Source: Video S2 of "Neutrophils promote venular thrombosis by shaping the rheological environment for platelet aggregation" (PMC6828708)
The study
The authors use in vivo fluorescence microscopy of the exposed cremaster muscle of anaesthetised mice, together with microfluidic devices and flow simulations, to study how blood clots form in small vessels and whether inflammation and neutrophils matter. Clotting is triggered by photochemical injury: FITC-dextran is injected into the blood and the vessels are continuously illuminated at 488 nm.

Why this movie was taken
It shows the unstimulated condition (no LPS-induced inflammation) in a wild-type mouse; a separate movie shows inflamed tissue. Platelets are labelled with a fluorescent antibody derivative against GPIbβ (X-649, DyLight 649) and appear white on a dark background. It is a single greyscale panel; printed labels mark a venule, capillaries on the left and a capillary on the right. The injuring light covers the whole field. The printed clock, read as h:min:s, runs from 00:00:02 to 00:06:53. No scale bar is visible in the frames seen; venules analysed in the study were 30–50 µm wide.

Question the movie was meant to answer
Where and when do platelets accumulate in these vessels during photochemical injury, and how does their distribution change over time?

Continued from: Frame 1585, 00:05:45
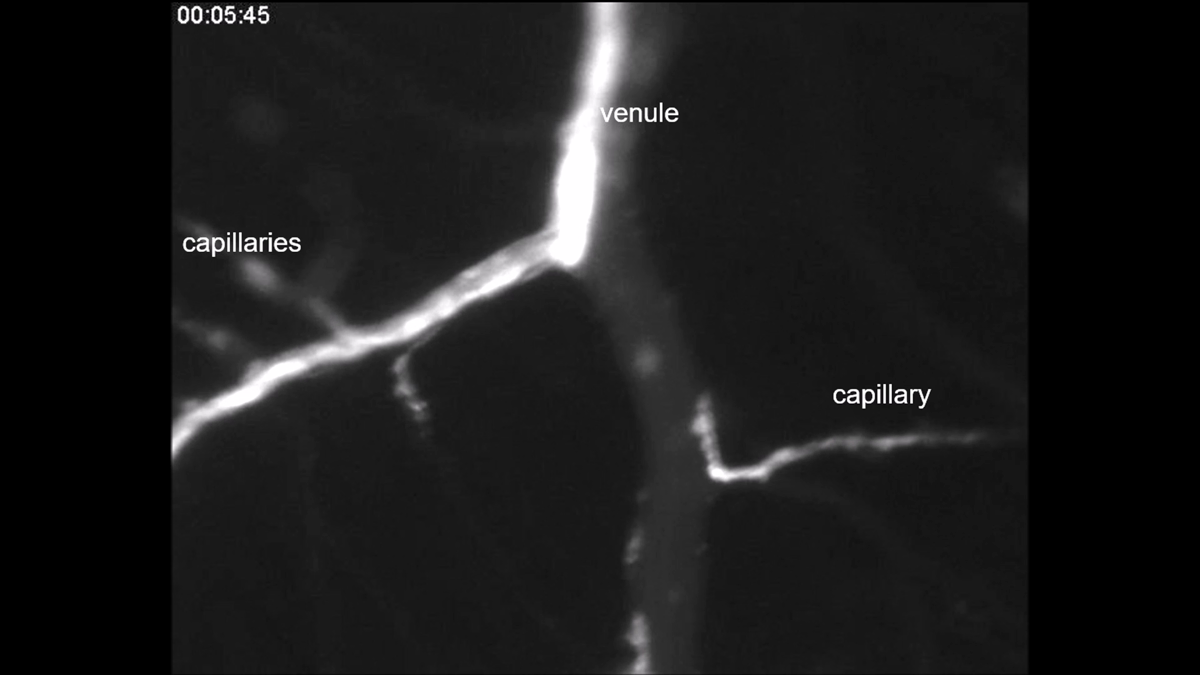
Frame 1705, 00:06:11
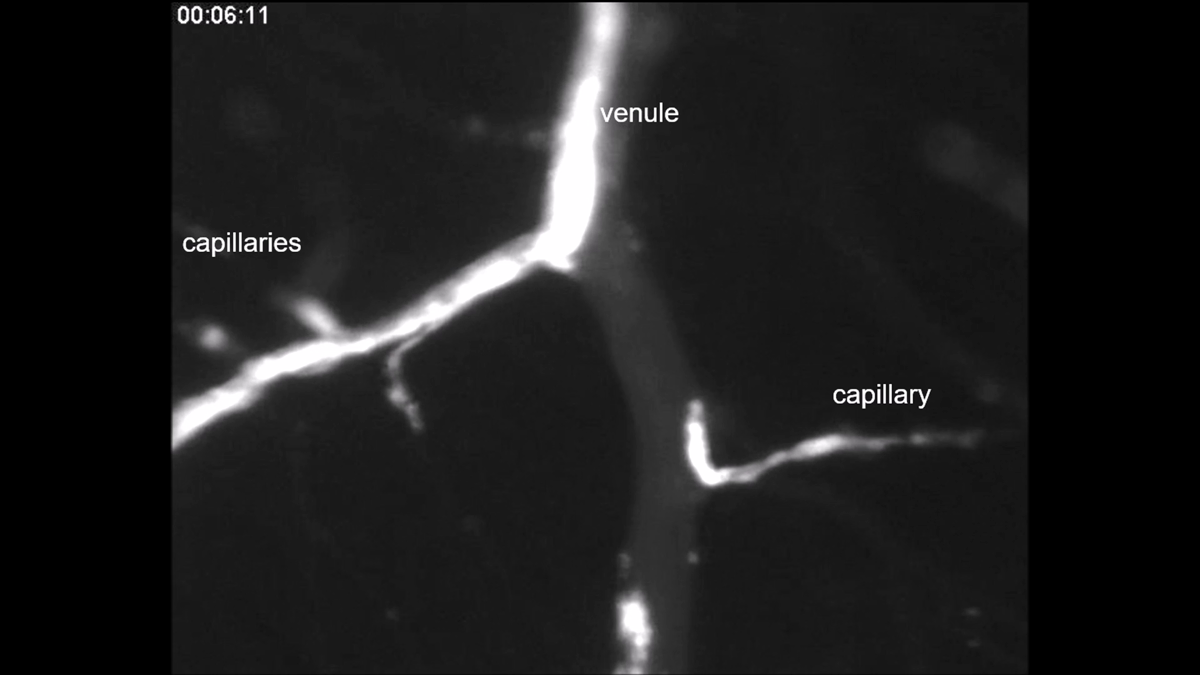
The left thrombus is now stable at the scale of the whole vessel: its continuous cord holds for 26 s, and the venular part stays thick past the branch mouth. A feeding capillary delivers more platelets to its edge. A platelet mass slides down this capillary between 5:45 and about 5:58, then halts at the junction, probably lodged against the cord, while the capillary behind it dims.

The right thrombus sheds only its tip this time. The distal venular clump hangs on a thinning tether from 5:54 to 6:00 and is gone by 6:01, but the root holds and the stub at the mouth then thickens. The anchorage is probably firmer than the outer platelet contacts.

On the upstream venule wall, a dense clump larger than any earlier deposit there comes into view behind the scattered clusters by 5:54. Its front creeps downstream at about one venule width per 20 s, the pace of the sliding far-left mass. This revises my view of wall deposits as always small, but the steady slide suggests a tethered mass from upstream, possibly an unseen capillary, rather than firm local adhesion. The adjacent venular lumen still looks open.

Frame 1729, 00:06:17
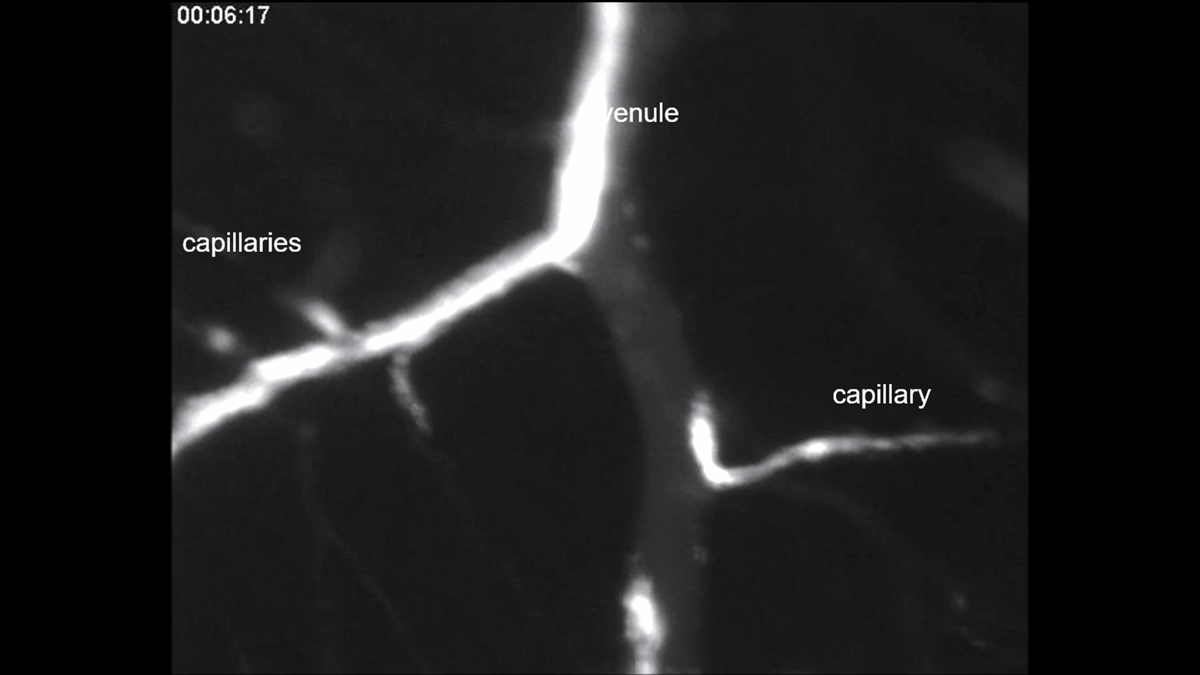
Both main thrombi keep their venular anchorage over these six seconds, so the system is in a phase of holding rather than shedding. The heel of platelets at the branch mouth changes outline from second to second without a steady trend. The branch cord looks straighter and smoother at the end, but focus is softest then, so stretching cannot be inferred.

Where the far-left cord meets the branch, a dim notch has opened across the join since 6:15. It is visible in successive frames and so is probably real: the upstream and downstream parts of the cord may be sliding at different speeds, leaving fewer platelets between them. It is not yet a break.

The small capillary below the branch keeps its platelets; its brightness varies with focus. The right stub keeps its root, while a denser segment deeper in that capillary shifts slightly toward the mouth. The upstream wall mass keeps creeping, its front advancing about a quarter of a venule width, so its bonds are still yielding. The venular lumen between these deposits still looks open.

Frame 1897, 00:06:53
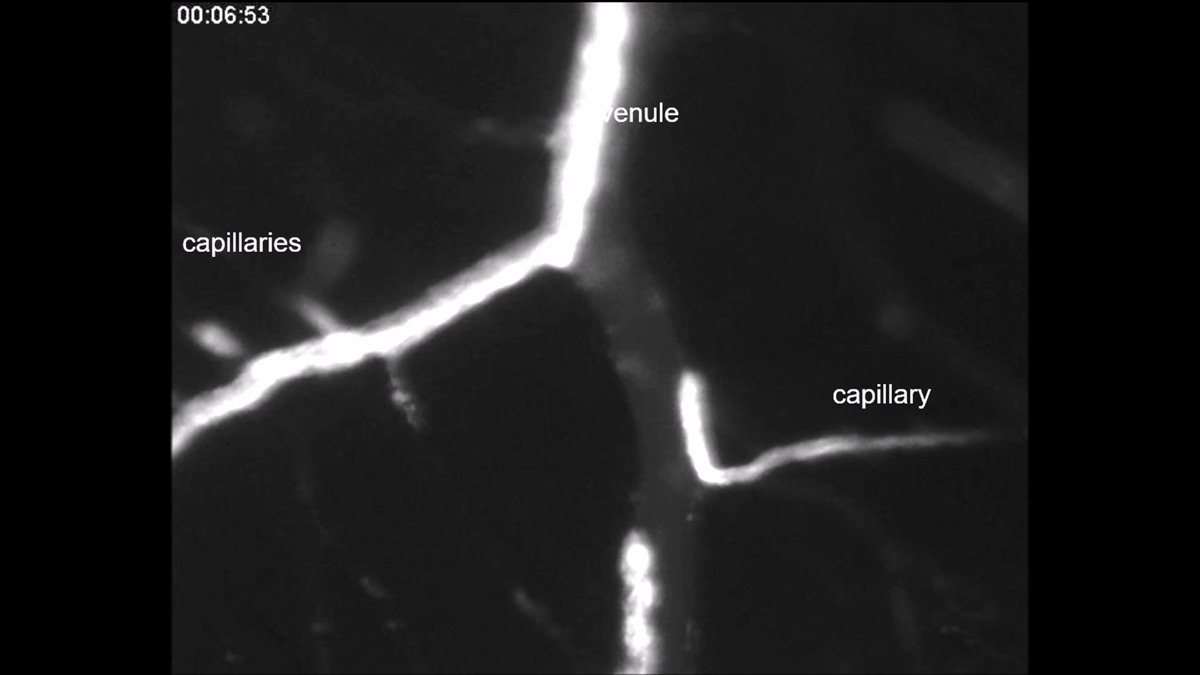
The thrombi end the movie in a phase of retention: for 36 s neither main cord visibly sheds within the field, although the left cord's downstream end lies outside it. On the left, the dim notch in the join shifts slowly downstream, narrows to a thin bridge by 6:28, then fills by 6:35, probably as the upstream mass slides into it and new platelets lodge there. The join is therefore stretched and repaired rather than broken. The small capillary below the branch still holds beaded platelets.

The right stub lengthens along the venule wall into a thick, blunt cord, while beads in its capillary merge into an even strand. Recruitment and sliding could both contribute; firmer integrin bonds or fibrin may explain the retention, but neither is labelled. The upstream wall mass advances by about three quarters of a venule width, more slowly than when it appeared, and trails a longer beaded tail, supporting slow sliding on yielding bonds.

Across the movie, platelets gathered first in capillaries, and the largest venular thrombi of traceable origin grew as their downstream extensions. Scattered direct wall deposits stayed small and transient, and open-looking lumen remains beside the cords.

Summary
Uninflamed vessels normally let platelets pass without sticking. Illuminated FITC-dextran probably damages endothelium through reactive oxygen species, allowing von Willebrand factor–GPIb capture, though neither is shown. At 0:02 the venule is open and only scattered platelets appear in smaller vessels. By 0:54 platelets line the capillaries in beaded rows, and by 1:46 these have packed into cords. By 2:38 the right cord runs along the venule wall and the left reaches the branch mouth. The cords slide slowly downstream, and the thrombi stretch, shed and regrow. The right loses its whole venular cord at 3:17, a clump at 3:42, most of its rebuilt cord at 4:13, and venular parts by 5:00 and 5:19; the left sheds clumps by 2:28, 3:48, 4:04 and 4:27. The left root nevertheless holds and grows, joining an upstream mass by 5:45. By 6:53 both cords are retained, probably because capture outpaces bond failure. Firmer integrin bonds or fibrin may contribute. Another mass, of unseen origin, has crept along the upstream venule wall since 5:54.

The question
Platelets accumulate first in capillaries, within the first minute, then extend through the side branch and capillary mouths into the venule by about 2:38. Their distribution changes from scattered beads to continuous cords that shed repeatedly before large deposits persist along the venule wall, as 0:02, 0:54, 2:38, 4:13, 5:45 and 6:53 show. The movie clearly answers where and when for the visible vessels. It answers only partly how venular thrombi arise: the two main cords are continuous with capillaries, but the large upstream mass enters from outside the field. Tracked dense segments show that sliding supplies part of the growth; how much comes from newly captured platelets is not resolved. In the study's movie of inflamed tissue, by contrast, deposits dot the venule's own wall by 0:53 and fill most of its width by about 3:03. One field cannot show how general either pattern is, and GPIbβ reveals neither activation nor fibrin.

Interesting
Large venular clumps creep for seconds before vanishing (2:17–2:28, 3:30–3:48), and the upstream mass slides after 5:54. They may be held by yielding tethers, perhaps von Willebrand factor strings or stretched platelets. When the right root fails at 3:16, the trailing end draws up behind an almost stationary tip, so the cord coheres and may briefly hold the wall. I am confident of the slow movement, not the tether. Faster imaging with von Willebrand factor labelling, or GPIbα blockade, could test this; in photochemically injured mouse jugular veins, inhibiting von Willebrand factor or GPIbα prolonged the time to occlusion (PMC4284388).

Shedding gives way to retention: the right capillary reseeds after 3:17, 3:42, 4:13, 5:00 and 5:19, but at 6:01 loses only its tip. Its anchorage may mature through integrins or fibrin. Confidence is moderate, since few cycles were seen. Labelling fibrin and P-selectin, with integrin or thrombin inhibition, could test this.

The capillary sharing the right mouth stays nearly free of platelets while its neighbour repeatedly forms thrombi. Flow or platelet supply may differ, or endothelium may be less injured. The contrast is clear, but depth or poor perfusion could contribute. Measuring flow in both and illuminating each separately would separate these explanations.

